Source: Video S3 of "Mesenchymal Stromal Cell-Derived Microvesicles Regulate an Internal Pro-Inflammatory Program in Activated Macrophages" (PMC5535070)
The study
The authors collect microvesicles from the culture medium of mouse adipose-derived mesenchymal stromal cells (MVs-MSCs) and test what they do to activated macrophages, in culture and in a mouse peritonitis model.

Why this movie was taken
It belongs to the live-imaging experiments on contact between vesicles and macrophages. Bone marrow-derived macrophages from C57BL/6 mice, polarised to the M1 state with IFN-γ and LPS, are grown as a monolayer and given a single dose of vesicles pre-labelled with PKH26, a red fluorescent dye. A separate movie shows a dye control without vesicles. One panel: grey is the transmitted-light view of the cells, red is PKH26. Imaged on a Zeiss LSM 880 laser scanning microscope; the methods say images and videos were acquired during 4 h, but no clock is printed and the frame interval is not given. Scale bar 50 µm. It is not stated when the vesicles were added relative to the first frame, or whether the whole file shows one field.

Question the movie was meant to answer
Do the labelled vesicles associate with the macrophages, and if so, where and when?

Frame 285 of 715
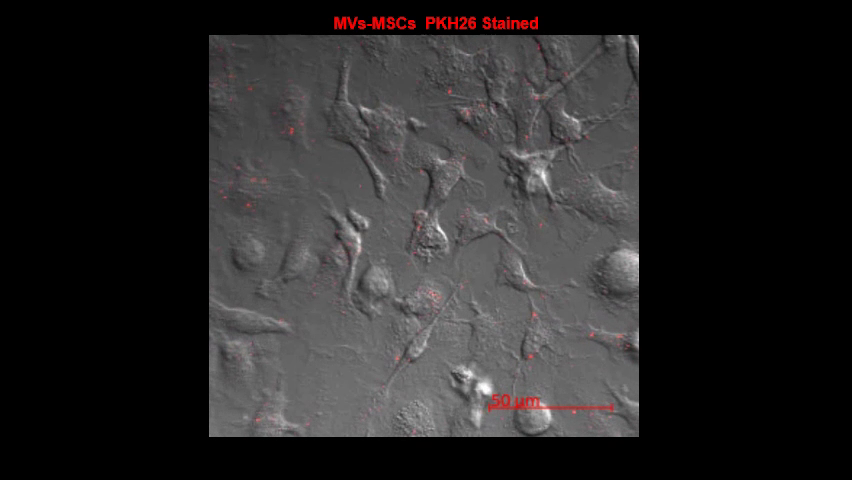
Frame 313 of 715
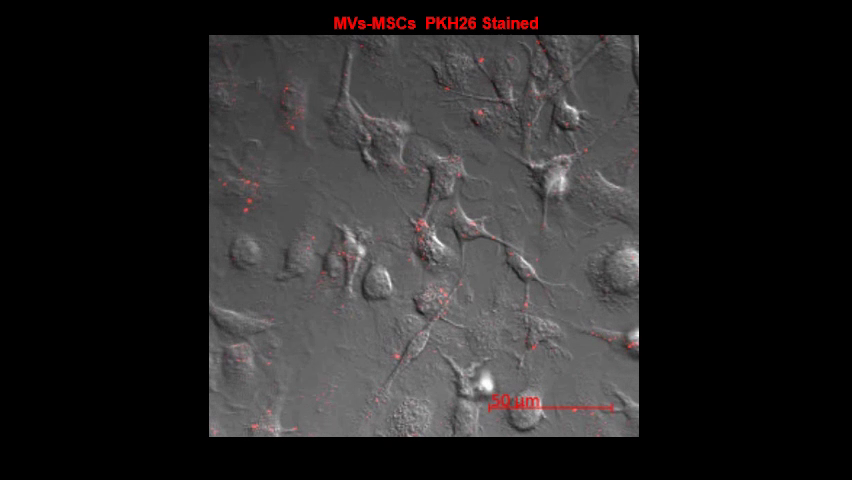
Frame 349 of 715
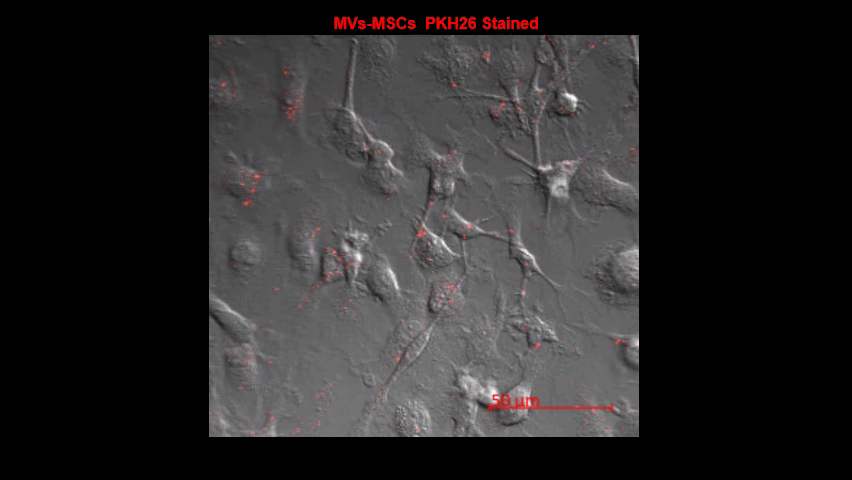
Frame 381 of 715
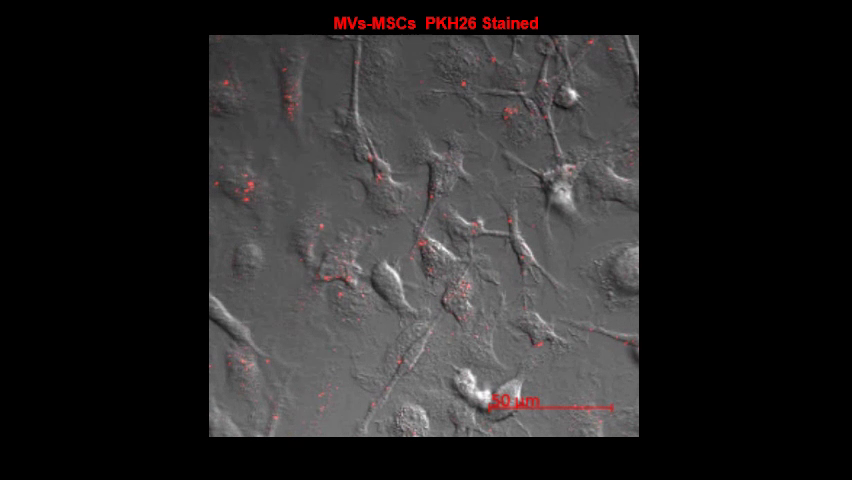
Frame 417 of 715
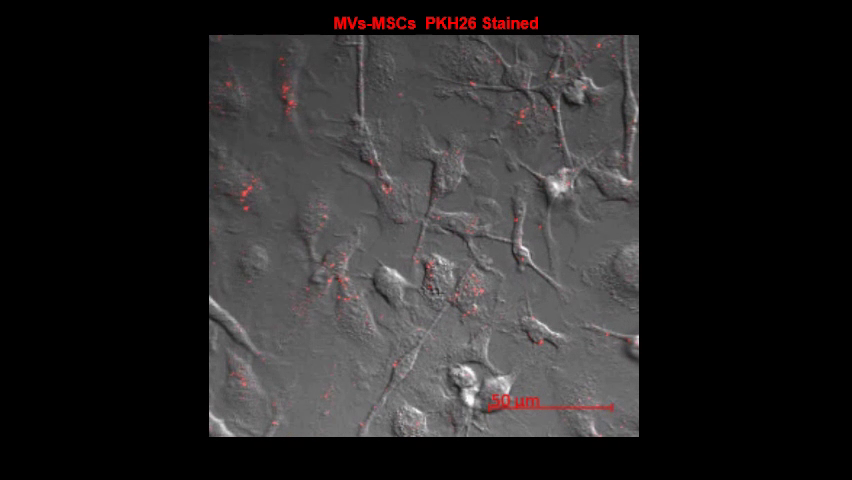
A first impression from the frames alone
Label is reeled along slender processes slowly, at a pace closer to actin-driven surfing or retraction than to fast motor transport. Frames and notes: a cluster first lying on substrate follows a thin strand in steps of about 6, 6, 5 and 9 µm to the foot of the cell body (241 to about 391), and a second punctum moves about 14 µm down a shortening upper arm (409-437). Inference: if the file spans 4 h (about 20 s per frame, unconfirmed), these are roughly 0.5-1.5 µm per minute. Established knowledge: microtubule motors usually move cargo much faster during runs, whereas actin retrograde flow and filopodial retraction are nearer this pace, and vesicle surfing on filopodia has been described in other cells. Label may therefore be outside the membrane during transit, with any entry occurring near the cell body.

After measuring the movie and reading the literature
Vesicle dye often travels with moving macrophages
One of the two red vesicle spots was mostly towed by the crawling macrophage and closed on the cell body only in a late burst, the other first moved outward and then slid inward ahead of its arm's tip, and the movie cannot say whether either was outside or inside the membrane.

What cannot be tested comes first: the movie has no clock, surface quench, inhibitor or depth, so neither motor nor membrane side can be named.

The first reader saw label reeled along two processes of a small spindle macrophage and suggested it rides outside on actin flow or retraction. The movement is real, but the cell's own travel was left out.

The lower cluster was followed from frame 195 to 391 without jumps. Between 241 and 351 it travels 16.5 µm while the body crawls 11-13 µm the same way. The gap to the body closes by only 3-5 µm, by DIC centroid, internal spot and DIC patches. It is mostly towed. Only in 351-387 does it close in, from 14.6 to 7.0 µm with the body nearly still, as the strand thins and parts. Retraction or surface flow would both fit. It did not start plainly on bare glass: from frame 161 it sits where this strand meets a neighbour's process tip.

The upper spot does move 13.5 µm inward in 409-437, but in the 96 frames before it moved outward, from 7.5 to 14.3 µm from the body. One result went against my first reading: in its inward run this spot leaves the arm tip behind, which stays near its old place until about frame 429. Tip retraction therefore does not explain it. Withdrawal of arm contents, surface flow and intracellular transport all remain.

So towing holds for 1 of the 2 reported spots. As a wider test, 329 automatic moving tracks were compared with the DIC texture under them: 179 (54%) share at least half their motion with it, against 20% at random places. The other 150 do not, and 196 keep a residual of half or more. Cell movement is a large part of the travel and not the whole.

Pace cannot decide. At an assumed 20 s per frame, the inward episodes run at 1.1-1.5 µm/min, near virus surfing on HeLa protrusions (2.2 µm/min), but coarse sampling hides short runs and favours slow spots. In Video 1, two clusters on one cell move in at roughly 1.5-3 µm/min by a rough clock from Figure 2A. The dye control has no red to follow.

The source paper reports attachment and incorporation only. Surfing and filopodial capture are known in other cells. I rate this a modest new case of familiar behaviour.

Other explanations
1) Surface surfing on retrograde actin flow (first reader). For: A's burst, and P sliding inward ahead of its arm tip; assumed pace near the published 2.2±0.8 µm/min for virus on HeLa protrusions. Against: A's near-constant distance for 110 frames; P outward for 96 frames. About 35% for one or both inward episodes; about 15% as the cause of the whole path.
2) Label already inside, moved by motors or flow of cytoplasm. For: P and L reverse; P leaves the tip behind. Against: no jumps, weak evidence because short runs between samples would be missed and only slow spots can be followed. About 30% for P's inward run.
3) Tip retraction or arm carriage for P. For: direction changes as the arm goes from growth to withdrawal. Against: tip lags P. About 25%, for P.
4) Drift, splice or identity swap. Against: smooth frames and small global drift; body distance is drift-proof. For: weak signal at 333-347; the large round cell meant as a static check shifted about 5.6 µm in 241-385. About 10%.
5) Dye aggregates rather than vesicles: the movie cannot separate them; Video 2 has no red.

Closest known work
Nearest opened: PMC2518865, HPV-16 particles on HeLa filopodia/retraction fibres move to the body at 2.2±0.8 µm/min by actin retrograde flow, blebbistatin-sensitive. Same: slow inward travel on thin processes. Differs: virus, HeLa, fast imaging, inhibitors.
PMC7190671 (opened): filopodia touch exosome deposits, cells migrate to and engulf them, median 6 min; cites Heusermann 2016. Tumour cells.
PMC12803517 (opened): restates that EVs bind and surf on filopodia before entry.
PMC3791455 (opened): macrophage filopodia hold surface-bound bacteria but do not pull them in; uptake at 1.6 µm/min after lamellipodium contact; cites filopodia as pulling tentacles (Kress 2007).
PMC8005704 (opened): MSC membrane particles enter macrophages partly by actin-dependent uptake.
Heusermann 2016 and Kress 2007 could not be opened under the ids tried.
Left as new: only the description in M1 macrophages with MSC vesicle label, of one cluster towed at near-constant distance and one spot going out then in on the same arm.

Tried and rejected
First arm-spot track locked on a different, nearly still spot at x~535; discarded. Second lost the spot after 425; redone. Jump search for motor runs: none, but sampling cannot see runs of seconds. Static round-cell control failed, as that cell shifts. The r=0.99 of A and body position compares two trends and is not used as evidence. My earlier reading that arm retraction carries P inward was tested and withdrawn: the tip lags. Clocking Video 3 from Video 1 rejected: different recordings. Loading all of Video 1 ran out of memory; cropped.

